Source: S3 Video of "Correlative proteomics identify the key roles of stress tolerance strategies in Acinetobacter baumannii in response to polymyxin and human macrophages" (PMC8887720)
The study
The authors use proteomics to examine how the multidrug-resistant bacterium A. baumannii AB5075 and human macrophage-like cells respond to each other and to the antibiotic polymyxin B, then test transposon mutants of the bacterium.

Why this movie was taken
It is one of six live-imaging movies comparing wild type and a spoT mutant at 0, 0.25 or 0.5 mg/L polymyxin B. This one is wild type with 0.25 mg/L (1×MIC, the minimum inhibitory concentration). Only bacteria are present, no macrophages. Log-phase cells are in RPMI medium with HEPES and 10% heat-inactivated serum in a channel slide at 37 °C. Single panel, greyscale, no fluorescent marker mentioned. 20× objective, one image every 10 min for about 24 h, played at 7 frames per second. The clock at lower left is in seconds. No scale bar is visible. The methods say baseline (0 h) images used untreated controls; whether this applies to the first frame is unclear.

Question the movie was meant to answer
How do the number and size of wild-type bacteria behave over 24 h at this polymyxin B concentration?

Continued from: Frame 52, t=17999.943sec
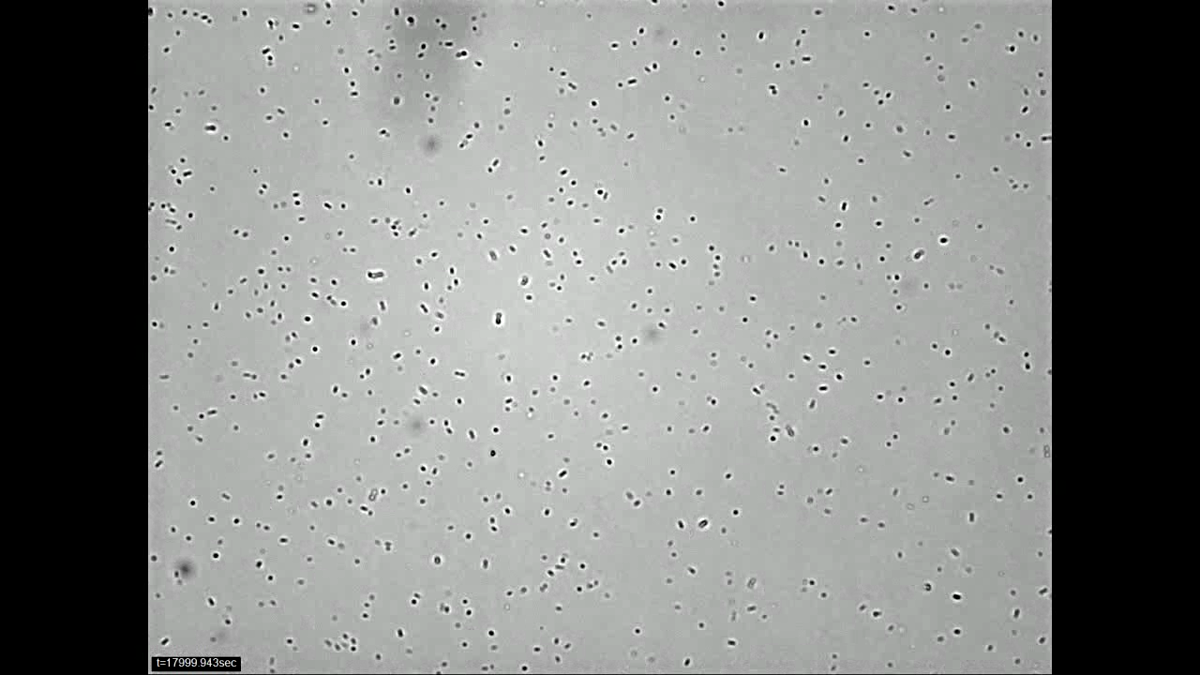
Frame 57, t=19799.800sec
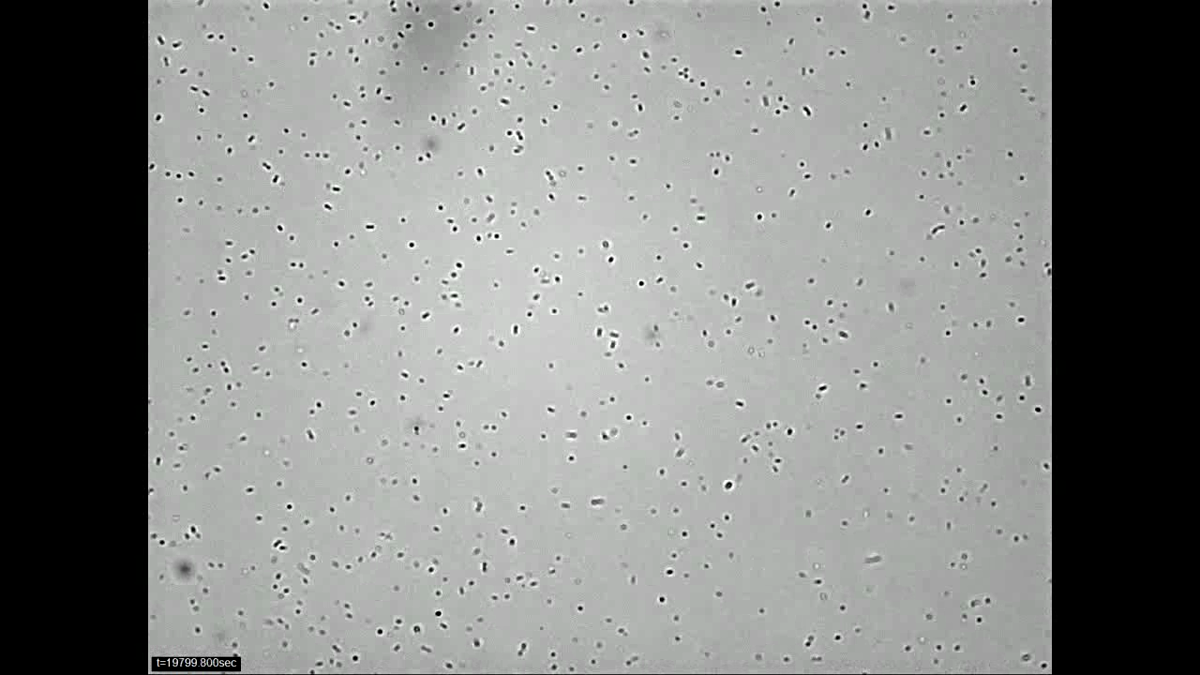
The population still holds level under polymyxin B, and the larger forms seen at 18000 s have not become a growing fraction of it. A few broad or two-lobed bodies recur in each image to 19800 s, but the dark, broad pairs become scarce and most of the large forms are now grey rods. Cells leaking cytoplasm after a stalled division could look like this, but so could intact rods or pairs out of focus, and drift may simply have replaced the earlier ones. This weakens my suggestion that envelope or division changes were beginning to spread.

Some enlarged cells are round, dark and bright-rimmed, such as one at 19800 s. They may be swollen, although a rod seen end-on near the focal plane remains possible.

Most cells are still single, compact and dense, with scattered short rods and pinched pairs. Cell number shows no clear change after 5.5 hours, so restrained growth and births balanced by losses both still fit.

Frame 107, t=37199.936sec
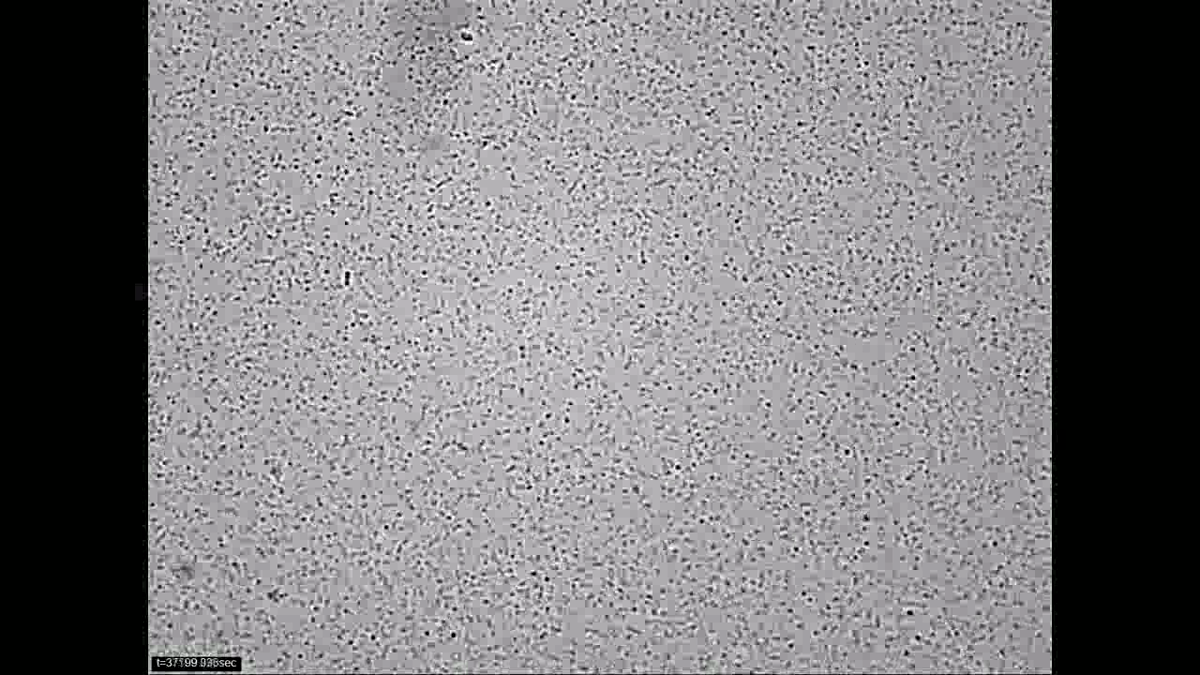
The population ends its long sparse phase when a dense front of bacteria sweeps in. Before that, number in view stays at about 550 to 780 cells until 30600 s, but some survivors begin to grow without separating: chains of three or more cells appear from about 20400 s and peak near 26400 s. Because a chain keeps its form as it moves, growth with failed daughter separation is likely. Multiple septa and filaments are known in this strain, which can also yield colistin-resistant cells lacking lipooligosaccharide [PMC8545086]. The movie does not show whether these chains are such mutants.

The chains also reveal slow bulk flow. One drifts steadily one way, slows, and reverses near 30000 s. At 31200 s a crowd enters from the edge it now moves away from, its rim rich in chains and long rods. The front advances nearly a third of the field every ten minutes and fills it by 33600 s, leaving about 4500 cells behind it, while density ahead stays unchanged. Division in place cannot do this, so cells that had multiplied elsewhere were probably carried in. Surface motility is known in this flagella-free species [PMC7997844], but the reversing drift favours flow.

From 34200 to 37200 s crowding is even, with no clear further rise.

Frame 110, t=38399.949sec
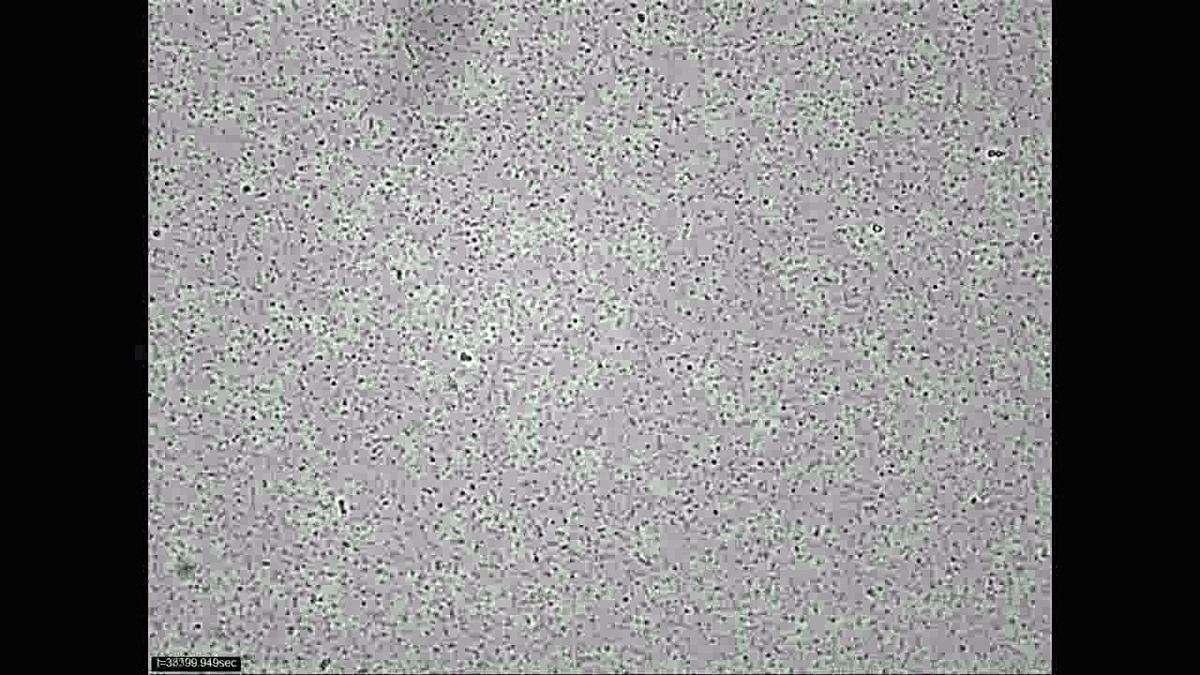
The dense population is holding under polymyxin B, and most of its cells appear intact. The clearer view at 37800 s shows thousands of small, mostly dark dots and short rods, so much of the faintness at 37200 s was compression, and widespread lysis looks unlikely.

Individual cells in that clear view are about as long and wide as those at 19800 s, so further shrinkage is not supported. They have kept the compact shape of the sparse phase, which suggests that this shape does not need crowding. Restrained elongation would fit, and (p)ppGpp could contribute, since polymyxin B is known to raise it in this species [PMC12742793]. Upright cells also fit.

Cell number shows no clear rise over these 20 minutes. Growth may be slowing, but one further doubling could take longer than this.

A few much larger dark bodies stand out, probably small clumps or unseparated cells. At 38400 s a pale-centred pair and a ring could be swollen or leaking cells, or simply out of focus. They are too rare to represent the population.

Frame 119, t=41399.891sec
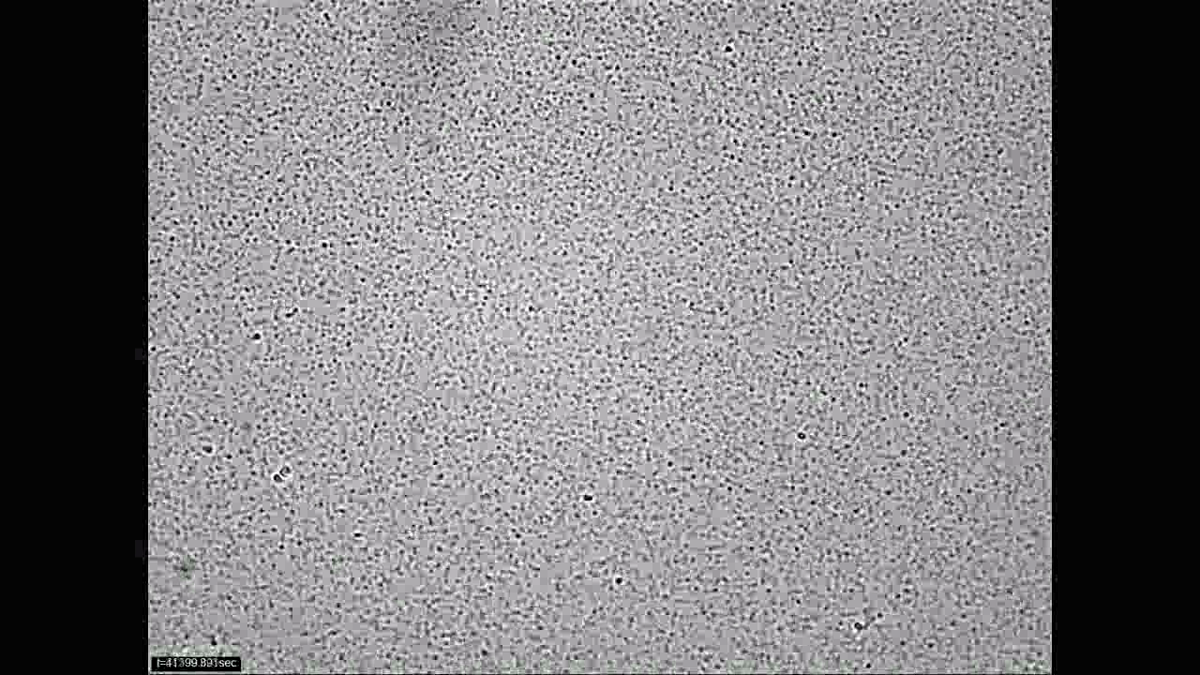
The layer keeps thickening slowly under polymyxin B. Between 38400 and 41400 s the remaining gaps fill in until small cells cover the field almost evenly, and the number that can be told apart rises by about a fifth. That is far less than a doubling in 50 minutes, so the bacteria in view are either dividing slowly, or dividing with losses, or being joined by settling and drifting cells. Finer image detail also adds to the apparent rise. Crowding hides some cells, so the true gain could be larger.

If the gain is division, at least part of the population now outpaces killing, whether because the cells have adapted or because less free drug remains.

Most cells still look like dark dots or very short rods. Crowding and compression blur their outlines, so I cannot say whether their size has changed.

A few large, bright-rimmed or two-lobed bodies appear in different places in successive images. They could be stalled or swollen pairs, or small clumps drifting through. They stay rare among thousands, so neither mass lysis nor a general division block is evident.

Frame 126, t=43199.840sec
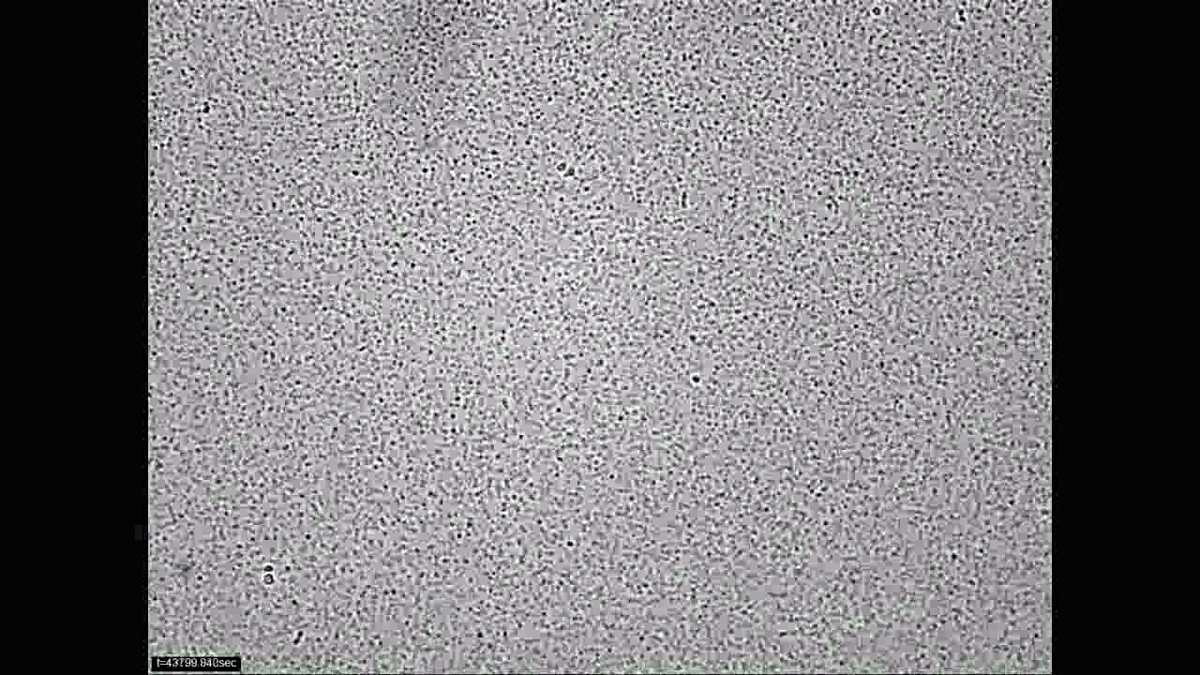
The population is holding its dense carpet under polymyxin B, with no clear further expansion or collapse up to about 43,800 s on the movie's own clock. The sharpest view, at 42,000 s, shows thousands of small, dark, separate cells, mostly dots with some very short rods. Most bacteria therefore still hold dense cytoplasm, which argues against mass lysis. Any further gain is hard to see because the crowd is near the limit of what can be counted, so continued growth and a slide toward stationary phase both fit. Their shape does not decide it: cells this compact were already present in the sparse phase, and in other work this strain formed filaments in stationary phase rather than becoming uniformly coccoid [PMC8545086].

One bright-rimmed, two-lobed body stays in nearly the same place from 42,000 s onward but changes orientation, as though tethered to the surface. It could be a swollen or stalled pair, or a small clump. I cannot see it separate or burst, and such forms remain rare.

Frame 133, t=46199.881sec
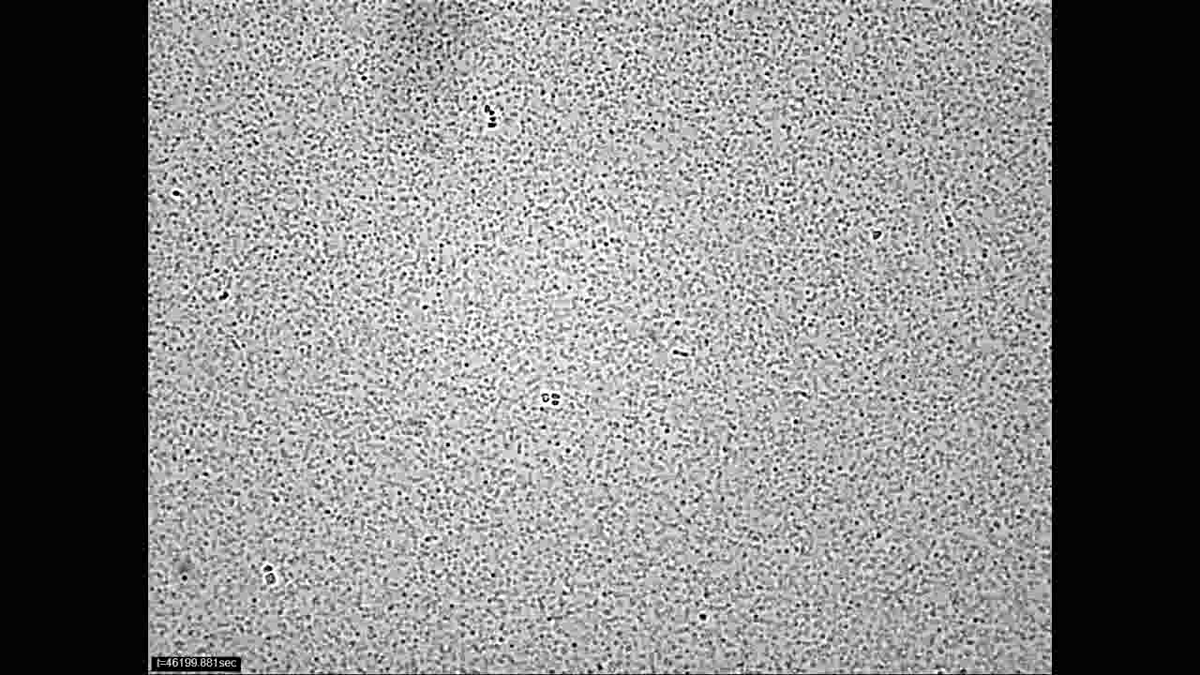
The bacteria keep their dense carpet under polymyxin B, with no clear gain or loss up to 46200 s. Most small cells remain dark and separate, so mass lysis still looks unlikely, and a plateau fits either slowed growth or births balanced by losses.

A few larger forms can now be followed, because they drift steadily the same way. A pale-centred body with a dark, lobed partner crosses about a third of the field in roughly 40 minutes, and a long rod turns as it goes. *Acinetobacter* has no flagella, so slow flow or convection is probably carrying them, while the pair near the lower corner stays put, presumably attached. This refines my earlier view: some large bodies that seemed new in each image were probably the same ones drifting through.

The pale body keeps its form without bursting, so if damaged its wall is holding. It may be a swollen or emptied cell, or simply out of focus. The rod shows no visible division.

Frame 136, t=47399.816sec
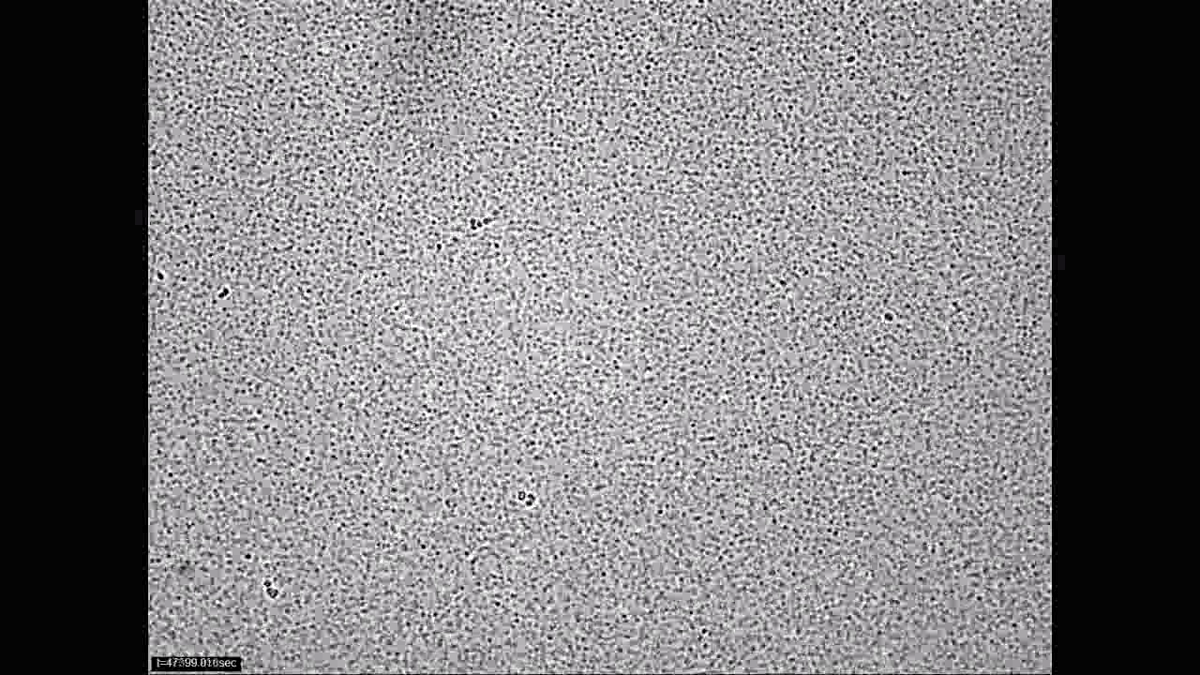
The bacteria keep their dense carpet under polymyxin B, with no convincing change in number or darkness by 47400 s. Small cells look slightly finer and more tightly packed at the end, but that is within the variation from compression, so it shows neither further growth nor shrinkage. A plateau still fits best.

The larger forms again support slow bulk flow. The pale-centred body with its lobed partner, the lobed chain and a dark body near the edge all move the same way at similar speed. Two others barely shift but change orientation, as if attached and pivoting.

The chain turns as it drifts yet keeps its lobes together, as would a row of daughters that have not separated or a small clump of adhering cells. The pale body remains intact, so bursting is not evident. Neither visibly divides in these 20 minutes, but such rare forms may not reflect the surrounding thousands, whose individual fates cannot be followed.

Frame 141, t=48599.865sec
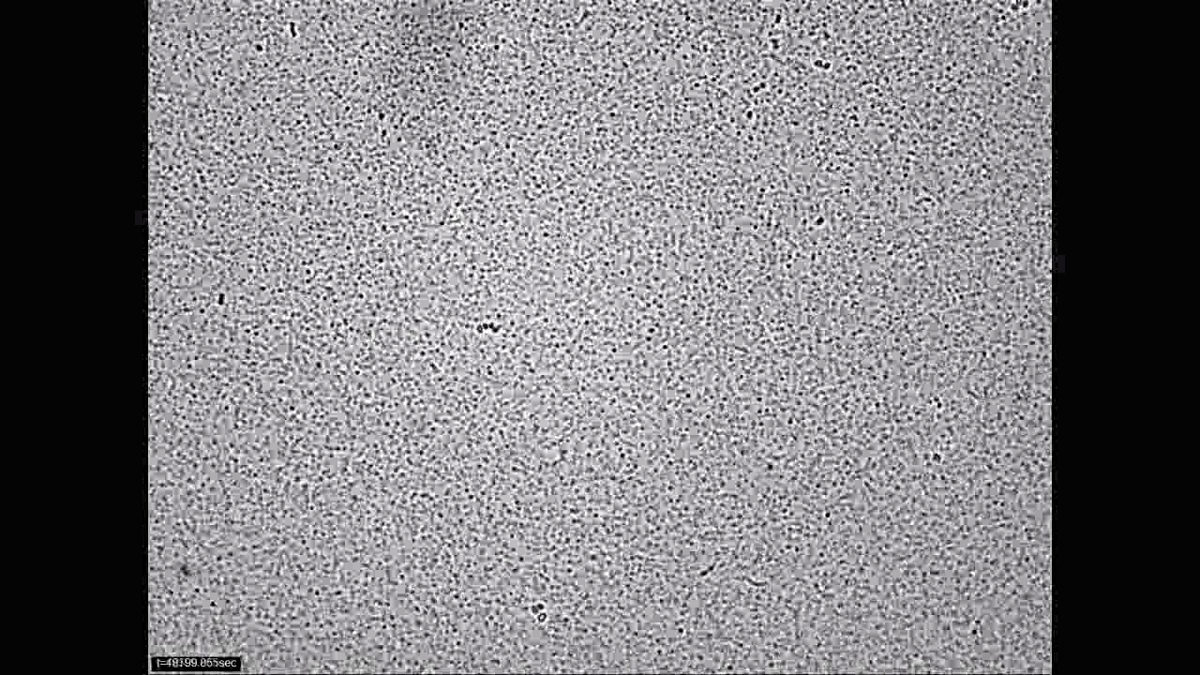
The bacteria hold their dense carpet under polymyxin B, with no convincing change in number or darkness, so the plateau continues and mass lysis still looks unlikely.

Slow bulk flow again explains most movement among the larger forms. The lobed chain and the pale-centred body with its partner keep drifting the same way and stay intact, while a lobed body near the lower corner is swept out of view. More large dark bodies appear along the upstream edge, probably carried in rather than formed there. One body near the side barely shifts but pivots, as if tethered.

One drifting body on the far side appears dark, then ring-like, then dark again. If it is the same body, that reversal favours tilting or a change in focal height over emptying, since a lysed cell cannot readily refill. This weakens the reading of other pale rings as leaking cells. The chain turns without separating, so it could be unseparated daughters or an adhering clump.

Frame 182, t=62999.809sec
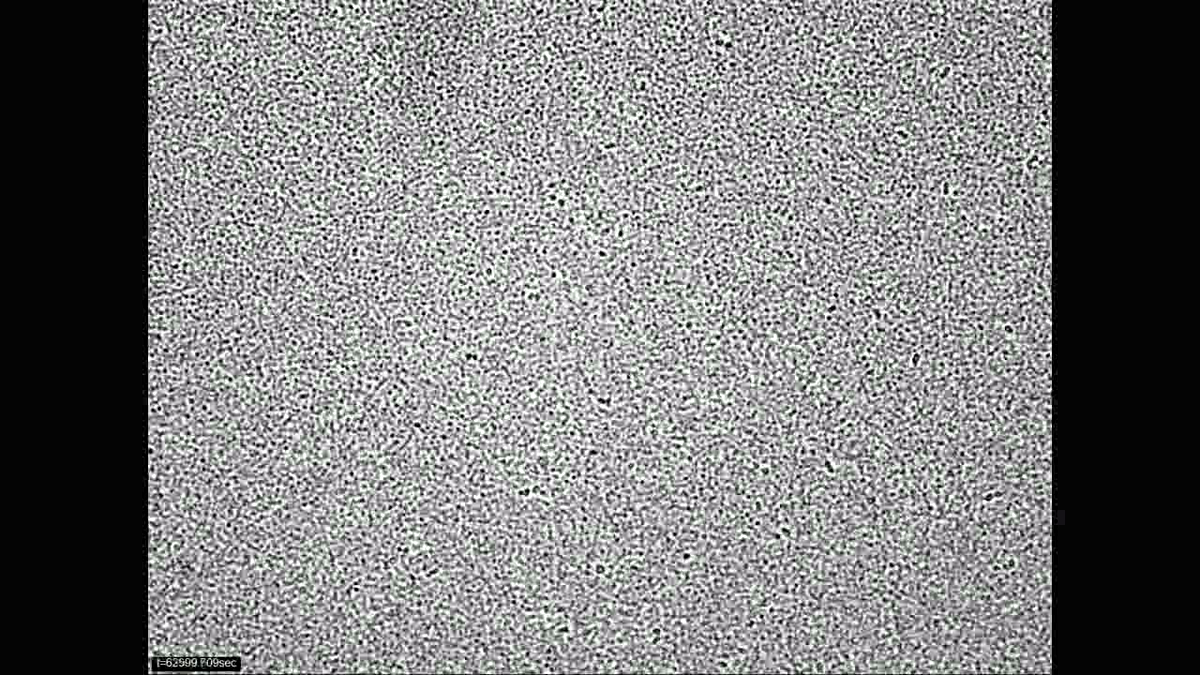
The bacteria have probably kept accumulating slowly under polymyxin B. Dark cell bodies cover about 29% of the field until about 54,000 s, then rise gradually from about 55,800 s to roughly 35% by 63,000 s, closing the pale spaces into a nearly continuous, even carpet. Division, settling or cells overlapping in depth could all add to this. The number of bodies that can be told apart stays near 6000 and image contrast climbs in step, so much of the change could be overlap and optics, and a growth rate cannot be read from it. The slow pace fits a population whose growth is limited, perhaps by nutrients.

No clearings or widespread pale ghosts appear, so mass lysis or late collapse is not evident, although dead cells could keep their contrast. Neighbouring cells merge into winding dark lines, probably from overlap and optics rather than filamentation, so size can no longer be judged. Larger two-lobed or ring-like bodies continue to drift through but remain rare among thousands, which still argues against a general division block.

